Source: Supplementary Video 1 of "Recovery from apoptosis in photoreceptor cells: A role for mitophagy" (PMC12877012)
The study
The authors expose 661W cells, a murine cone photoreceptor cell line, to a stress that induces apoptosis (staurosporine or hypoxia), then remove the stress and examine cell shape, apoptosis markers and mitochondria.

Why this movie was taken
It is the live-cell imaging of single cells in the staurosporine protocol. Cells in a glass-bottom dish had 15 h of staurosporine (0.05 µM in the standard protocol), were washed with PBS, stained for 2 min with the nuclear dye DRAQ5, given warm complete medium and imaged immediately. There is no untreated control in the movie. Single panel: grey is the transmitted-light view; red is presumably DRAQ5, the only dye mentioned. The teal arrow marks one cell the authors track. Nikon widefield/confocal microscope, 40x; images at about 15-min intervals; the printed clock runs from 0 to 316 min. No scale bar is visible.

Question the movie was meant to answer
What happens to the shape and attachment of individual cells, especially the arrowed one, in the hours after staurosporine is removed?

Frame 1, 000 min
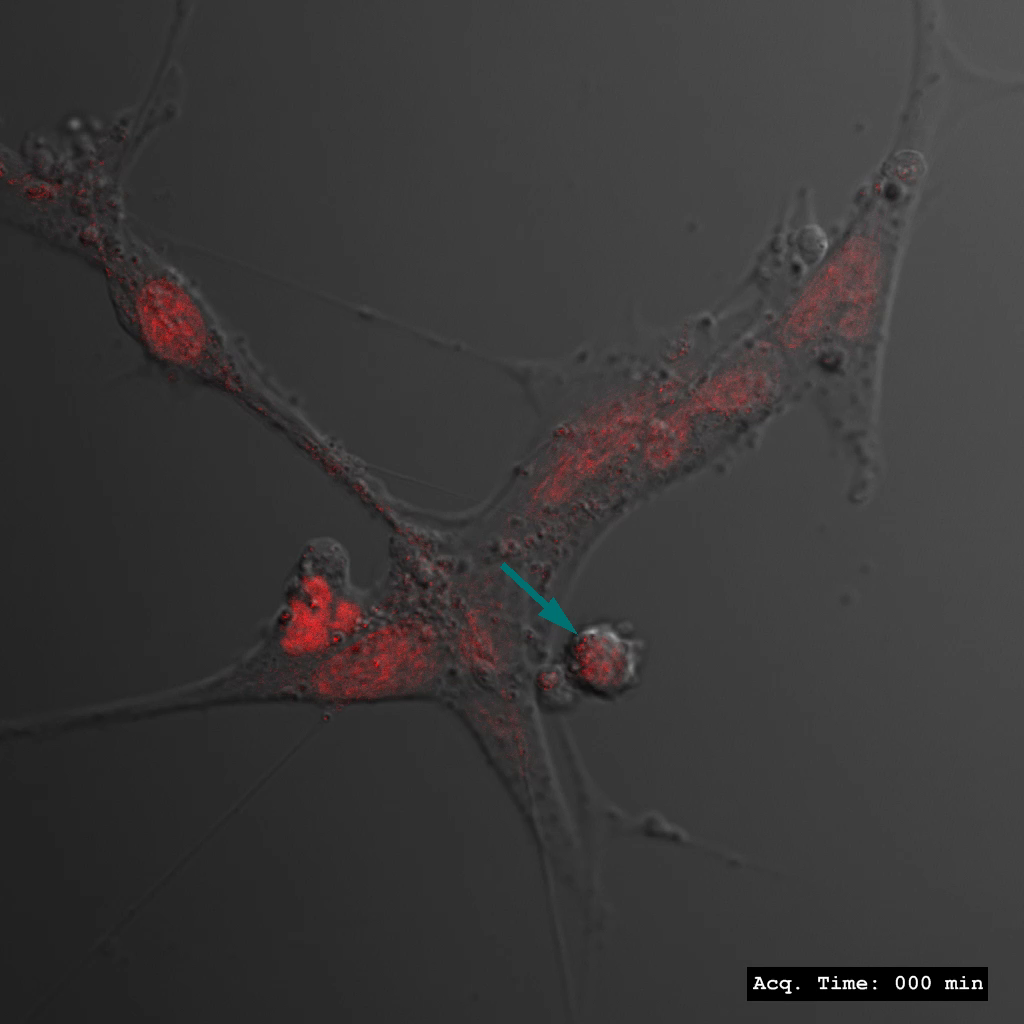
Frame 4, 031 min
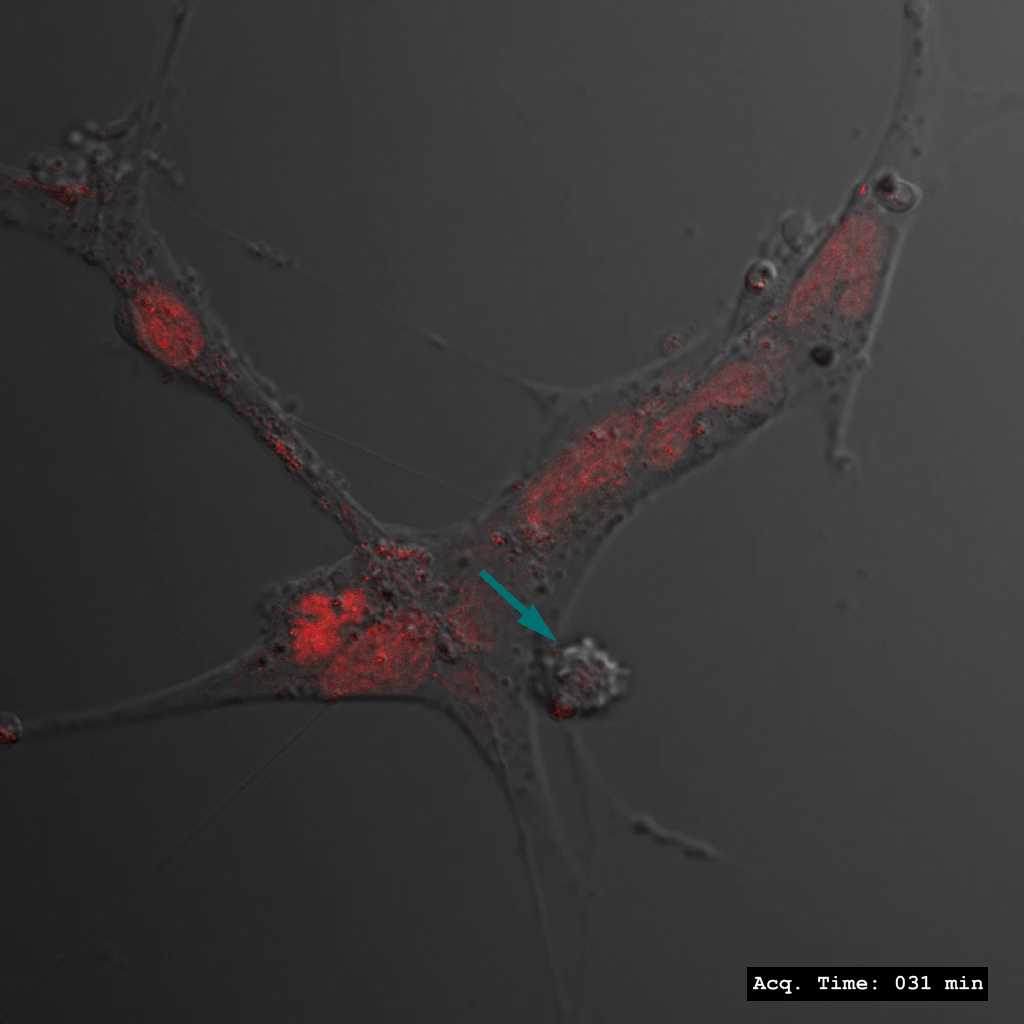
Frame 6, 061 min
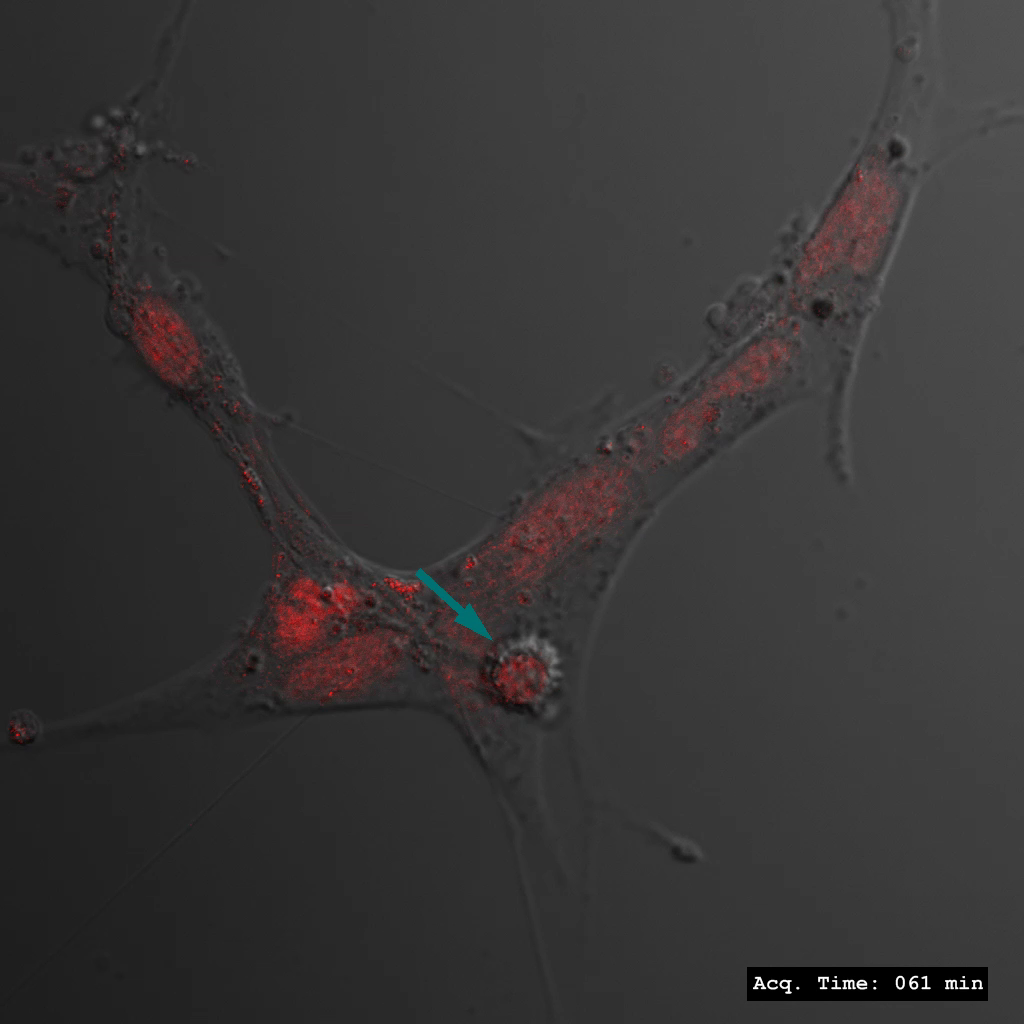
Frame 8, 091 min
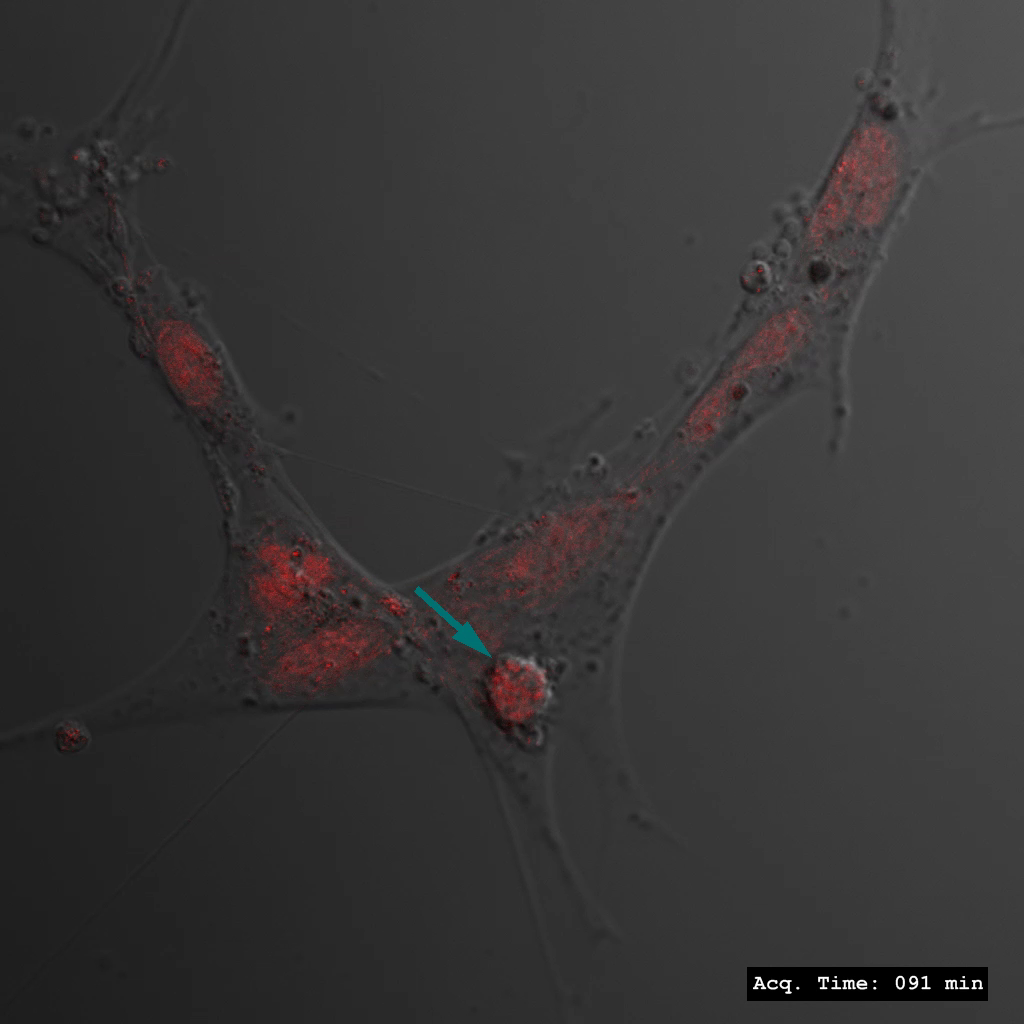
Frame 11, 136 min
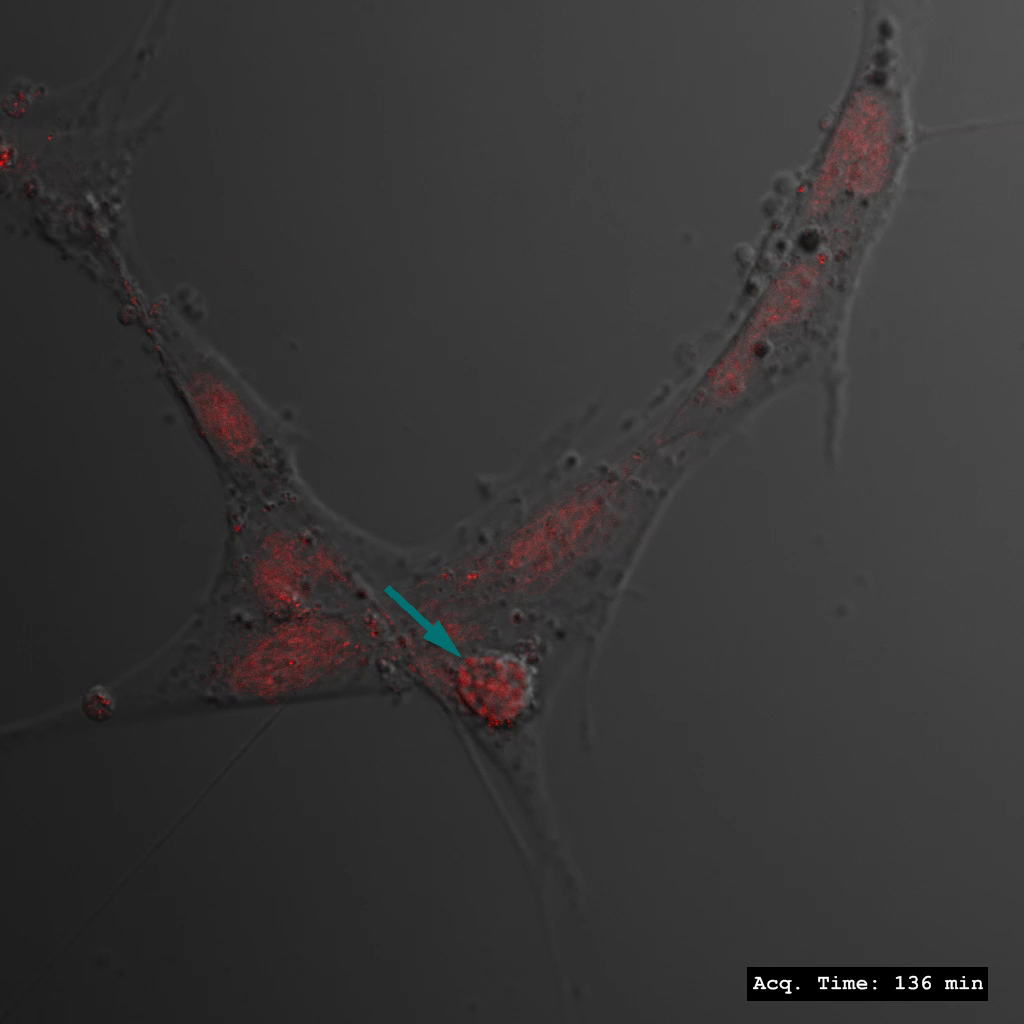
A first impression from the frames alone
A rounded, blebbing cell crosses over its neighbours and spreads at the opposite free margin after a long delay. Seen: the cell is round or blebbing through about frame 16. It flattens and ruffles in frames 17-18, protrudes over glass in frames 19-20, has a taut edge in frame 21 and tapers along an arm in frames 22-23. Relative to the lower neighbour's nucleus it moves from the outer margin to the inner concave margin, rather than spreading where it started next to open glass. Known: rounded cells can respread once kinase inhibition ends, and reversal of apoptosis is described in other lines. Inference: spreading may need a neighbour surface or a tensioned concave edge as a foothold, so recovery could be cell-assisted. Alternatives are passive carriage by the contracting cluster followed by ordinary respreading, or simple reversal of the drug's direct cytoskeletal effect without deep apoptosis.

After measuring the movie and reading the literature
One rounded cell crosses neighbours before flattening
After the drug staurosporine was washed out, one rounded, blebbing cell (1 of 1 followed) stayed round for about 3.5 h, overlapping its neighbours while its nucleus came to look larger, moved across them to the far edge of the group, and only there flattened and stretched out; whether the neighbours helped it was not tested.

What cannot be tested comes first. The movie has no membrane label, depth series, caspase marker or matched isolated cell, so it cannot say why the arrowed cell flattened where it did. What follows describes one cell.

The authors report that this cell goes from round and blebbed to elongated by 316 min. The first reader added a route: over its neighbours and out the other side. The route is confirmed, in 1 of 1 cell.

The cell begins beside bare glass on the outer side of the group. Within an hour it overlaps the neighbours' thin sheet, which advances past it. It stays round until about frame 16. Meanwhile its red nuclear profile enlarges 2.4- to 3.4-fold by frame 13, depending on threshold, with similar sharpness. The overall footprint does not grow, so I do not claim that the cell regains volume; a change in nuclear height could contribute.

From about frame 12, still round, it moves up across the group. Between frames 13 and 19 it travels 97 px left and 137 px up, while 6 of 6 nearby nuclei move up by 40 px or less. Surrounding texture is nearly still in frames 13-16, where the same measurement recovers the cell's own motion; in frames 16-18 that control fails. Earlier leftward drift is largely shared with a neighbour. Passive carriage therefore explains part of the journey, but probably not the crossing. At the concave edge the cell flattens, sends out projections and a ruffle, and elongates. Its outline and a travelling vesicle argue against a tracking swap.

The proposed foothold role is not supported. In the paper's Fig. 2A one shrunken, blebbed cell, separate from its neighbour, has flattened on glass by 150 min, sooner than the arrowed cell. In the movie one other blebbing cell recovers in place within about an hour, though it touches neighbours. Both seemed better attached initially, so neither is a matched control. My inference is that the cell flattens once it reaches accessible substrate, as melanoma cells do on an endothelial layer.

Deep apoptosis in this cell is also undecided: population blots show cleaved caspase-3, but staurosporine can round 661W somas without significant apoptosis.

Recovery from blebbing, and later migration, are known. What remains new is this cell's route, not described in the source passages, Figs 1-5 or supplement text I read; supplementary images could not be opened. Equally rounded isolated and neighbour-borne cells should be compared with membrane labels and a caspase reporter.

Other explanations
1. Neighbour-assisted recovery (neighbours or a tensioned concave edge needed as foothold): about 10%. For: the 1 arrowed cell flattens at the concave edge. Against: the separate cell in Fig. 2A. Contact may equally slow flattening.
2. Passive carriage by the contracting cluster: about 15% for the decisive crossing. For: the leftward drift in frames 5-16 is largely shared with the lower-left nucleus (relative x about 172-202 px). Against: the 137 px upward move exceeds that of 6 of 6 nuclei, and surrounding texture is nearly still in frames 13-16. For frames 16-18 the texture test failed its own control. Traction from a moving upper surface cannot be excluded.
3. Reversal of the drug's direct cytoskeletal effect without deep apoptosis; compatible with the best explanation, about 50%. For: a 661W study reports round, raised somas at 100 nM-1 uM without significant apoptosis. Against: cleaved caspase-3 and PARP rise in the treated population. No marker in this cell.
4. Tracking swap: under 5%. Against: continuous centroid, outline, travelling vesicle.
5. Mitotic rounding or engulfment: under 5%. No division seen; the cell emerges with its own outline.

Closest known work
Nearest: PMC12877012 (source; opened): the same cell, reported as round to elongated. Left as new: the crossing of neighbours, the flattening site and the larger nuclear profile beforehand, in 1 cell.
PMC10329692 (opened): neuronal lines recover from shrinkage, blebbing and nuclear condensation after ethanol removal. Same reversal; differs in stress and cells; no crossing in the passages read.
PMC5655817 (opened): review; late anastasis involves cytoskeletal rearrangement and increased migration. Not one cell over others.
PMC5310529 (opened): migration genes peak from 6 h of recovery; migration in HeLa cells. Population data.
PMC4684327 (opened): staurosporine gives 661W cells round somas and neurites without significant apoptosis; no washout in the passages read.
PMC4266671 (opened): melanoma cells on an endothelial layer reach substrate at junctions and flatten. Same: a cell over others flattening at substrate. Differs: no apoptotic stress, entry at junctions.
PMC8590049 (opened): stressed cells release FGF2 that protects neighbours; survival, not flattening.
PMC12527913 (search abstract only): edge curvature sets epithelial migration mode.

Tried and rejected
Stage-drift correction by phase correlation gave incoherent shifts. DIC roughness at the cell falls gradually (13.4 to 6.6), includes the arrow, and was not used to time flattening. The idea that the whole cell regains size was dropped: its footprint did not grow. Block matching was kept only for frames 13-16 because its control failed afterwards. Lower-left nucleus areas were unusable. The bleb cluster at upper right in frames 19-23 could not be assigned to a cell. Searches on neighbour-dependent recovery returned no matching paper; ten searches of openly licensed papers cannot prove absence.

